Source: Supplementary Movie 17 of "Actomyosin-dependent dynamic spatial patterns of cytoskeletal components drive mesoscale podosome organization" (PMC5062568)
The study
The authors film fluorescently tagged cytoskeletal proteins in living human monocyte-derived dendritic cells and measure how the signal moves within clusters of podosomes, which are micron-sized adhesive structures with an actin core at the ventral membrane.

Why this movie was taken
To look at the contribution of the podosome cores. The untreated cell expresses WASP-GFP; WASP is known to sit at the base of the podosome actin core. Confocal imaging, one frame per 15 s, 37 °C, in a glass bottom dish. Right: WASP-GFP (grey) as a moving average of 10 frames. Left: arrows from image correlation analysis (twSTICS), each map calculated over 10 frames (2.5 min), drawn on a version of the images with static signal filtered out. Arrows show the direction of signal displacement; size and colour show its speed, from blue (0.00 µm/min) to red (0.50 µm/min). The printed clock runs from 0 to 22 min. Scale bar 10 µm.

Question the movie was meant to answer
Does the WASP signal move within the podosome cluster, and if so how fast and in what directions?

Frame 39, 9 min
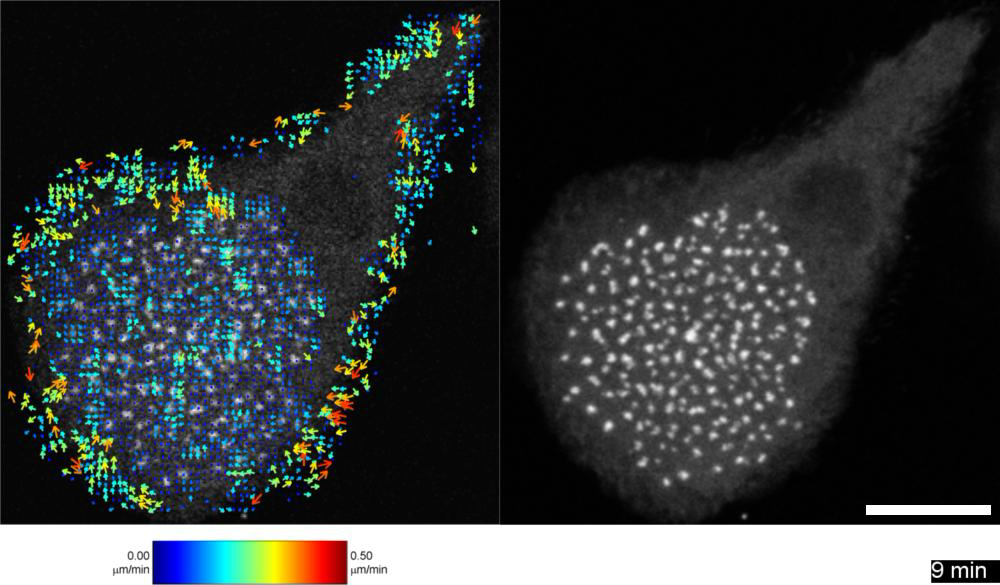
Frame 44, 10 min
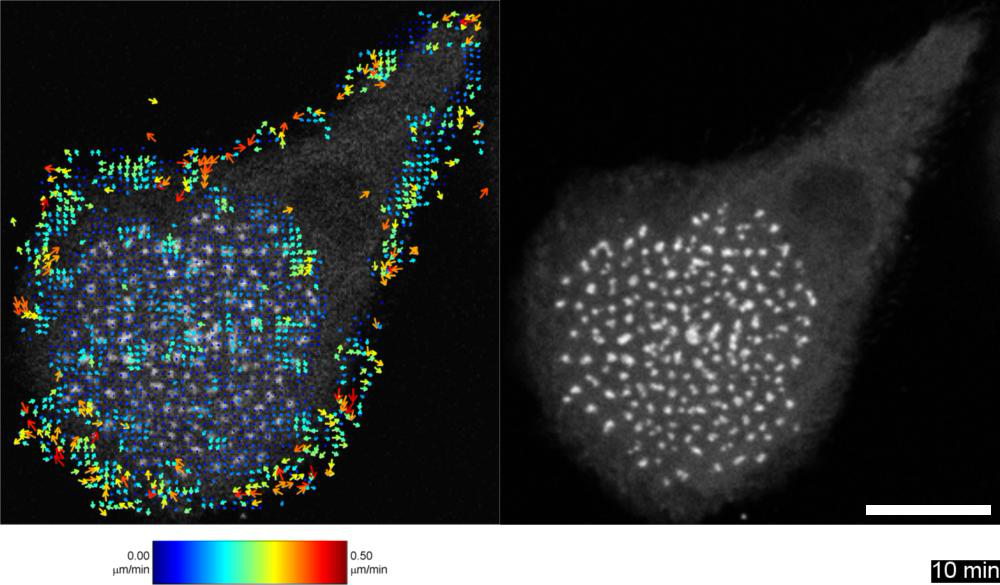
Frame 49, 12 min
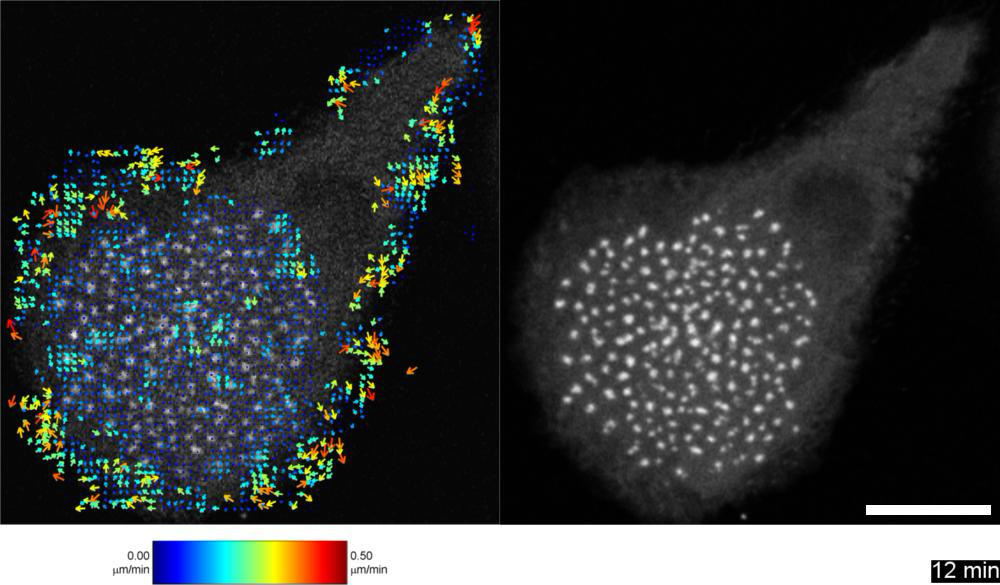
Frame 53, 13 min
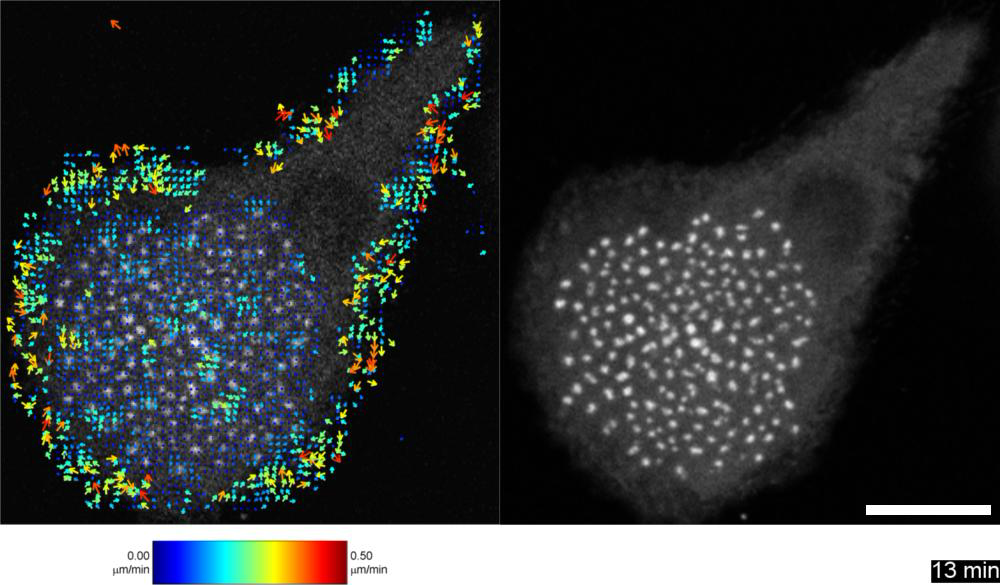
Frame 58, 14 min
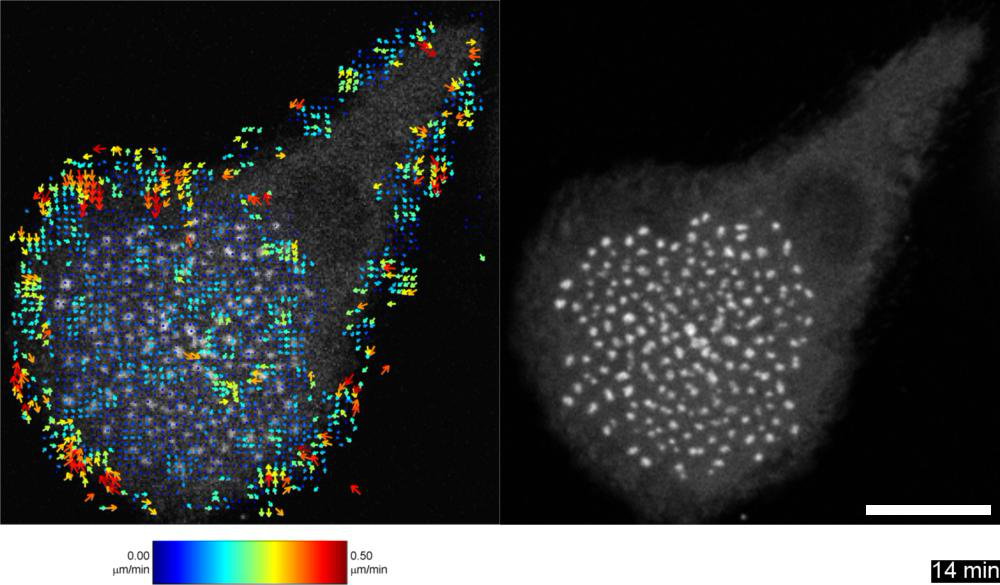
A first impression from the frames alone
Overloaded WASP cores hollow out before they fragment or collapse. Seen in the frames: the central core widens to about 1.25 µm², its middle dims before its edge, and two cores remain about 1 µm apart. Later, another loaded core briefly becomes a ring about 1 µm across and then shrinks to a small spot. Established: WASP normally lies with branched actin in the core. Inference: once a core passes a size limit, its centre may lose WASP or branched actin first, so that the rim breaks into daughters or collapses. This would be a size-dependent route to podosome division or death. A moving average of separating or orbiting spots could also make a false ring.

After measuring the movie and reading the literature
Oversized podosome cores split; true rings unproven
In one dendritic cell, 15 of the 19 largest WASP-labelled podosome cores showed two or more spots within three minutes, but no closed ring could be proved and large cores did not clearly fade more often than small ones.

What could not be tested comes first: no other WASP movie is available, there is no actin channel, and the pixel size cannot resolve whether a large core is already several units. The cause of what follows is therefore open.

The reader reported two overloaded WASP cores that hollow out before breaking or collapsing, and feared a false ring from the 2.5 min average. The left panel helps: under its arrows are unaveraged frames that keep their static signal. Combining both panels gave estimated single frames, with modest hold-out accuracy (r = 0.45).

Core A, at 1.41 µm2 the largest single-peak core in the movie, is filled at raw 44-47. Its middle then falls while two lobes stay, and by raw 55 it is two spots. The valley is open at the sides, and two spots fit best at frames 45-47; at raw 48-50 the fits do not decide. This is a dumbbell division.

Core B is the better case for hollowing. It is filled at raw 64 and loses its middle over about 1.5 min. A disc with a hole beats two spots at frames 62-67, and one arrow-free single frame shows a trough between left and right lobes. However, the top and lower edges there are within noise of the centre, the enclosed dip is 9% of rim height in one movie frame, and part of the rim is no brighter than the centre. A C-shape or bridged cores are equally fair. B does not collapse: one lobe persists and another re-forms by raw 77-79.

Splitting does depend on size in this one cell. Two or more peaks appeared within 3 min in 15 of 19 episodes above 0.7 µm2, 37 of 68 at 0.5-0.7 and 8 of 244 below 0.2. Unsplit simulated cores reach at most 3% by the two-frame rule. Preferential dimming of the middle was seen in 11 of 17 cores above 0.7 µm2, but in only 2 of 6 above 0.9 and without a noise null. Loss of signal has no clear size trend.

The simplest account, by inference, is that large patches are fused core units that separate again. The paper already names splitting, merging and fission; Supplementary Fig. 6 plots only vectors, velocities and correlations. WASP normally fills the centre of a core about 0.38 µm wide. Central instability remains possible, at about 12-15%.

What is left is a size-to-splitting count in one cell. A general hollow stage and a collapse route are not supported.

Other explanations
1. Size-limited loss of WASP from the core centre, then rim break-up (reader's idea): about 15%. For: B's off-centre hole; the centre fell below 80% of the edge in 11 of 17 measured cores above 0.7 µm2, v 100 of 421 below 0.5 µm2. Against: only 2 of 6 in the largest class did so; 0 of the enclosed holes lasted 3 frames; blur hides holes in small cores and fission of a composite also dims the middle. No noise null was run for the centre/edge ratio.
2. A ring made only by the moving average: about 8% for B. Single left frames show a trough between left and right lobes, so at least part of it is not averaging; the estimated frames are not fully independent of the average.
3. Noise on a flat-topped core: about 7%. It could close B's ring, but unsplit simulated cores reach only 0-3% two-frame splitting.
4. Focus, bleaching, clipping or filtering: about 5%. Cluster pixels are not clipped in the right panel, and static signal is not subtracted in the display. Cluster and cytosolic intensity drop about 10-20% near raw 68-74, which may add to B's dimming.

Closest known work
PMC5062568 (source, passages opened): names splitting, merging and fission of cores; gives no size dependence or ring. PMC6858452 (passages opened): nearest on structure. Same protein and cell type; WASP and Arp3 occupy the central part of the core (WASP FWHM 0.38 µm), encased by linear actin. It gives average profiles, not dividing oversized cores. PMC9329332 (passages opened): hourglass actin core in phagocytic podosomes, a vertical shape. PMC5765046 (search abstract only): fission of podosome rosettes, not of single cores. PMC10202956 (search abstract only): model of podosome oscillations. What is left as new: a count in one cell linking WASP core size to splitting. Untested lead from memory: macrophage podosomes forming by growth and fragmentation of larger precursors; searches did not return it, and it could make the size link already known.

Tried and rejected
Masked 3-frame means of the left panel: arrows hide too much except B near left frames 61-65. Automatic hole search: none lasted 3 frames; it picked out B but was not validated on synthetic rings, so its low count is weak evidence of absence. Ring model for A rejected at frames 45-47, undecided at raw 48-50. Two-spot test of B at raw 67-68 failed because a spot went negative. Fits assumed a noise level and residuals exceeded it at many frames, so BIC only ranks models. First census returned nothing and was rewritten. Collapse of overloaded cores rejected as a rule: signal loss is 12 of 19 above 0.7 µm2 v 36 of 68 at 0.5-0.7 µm2.

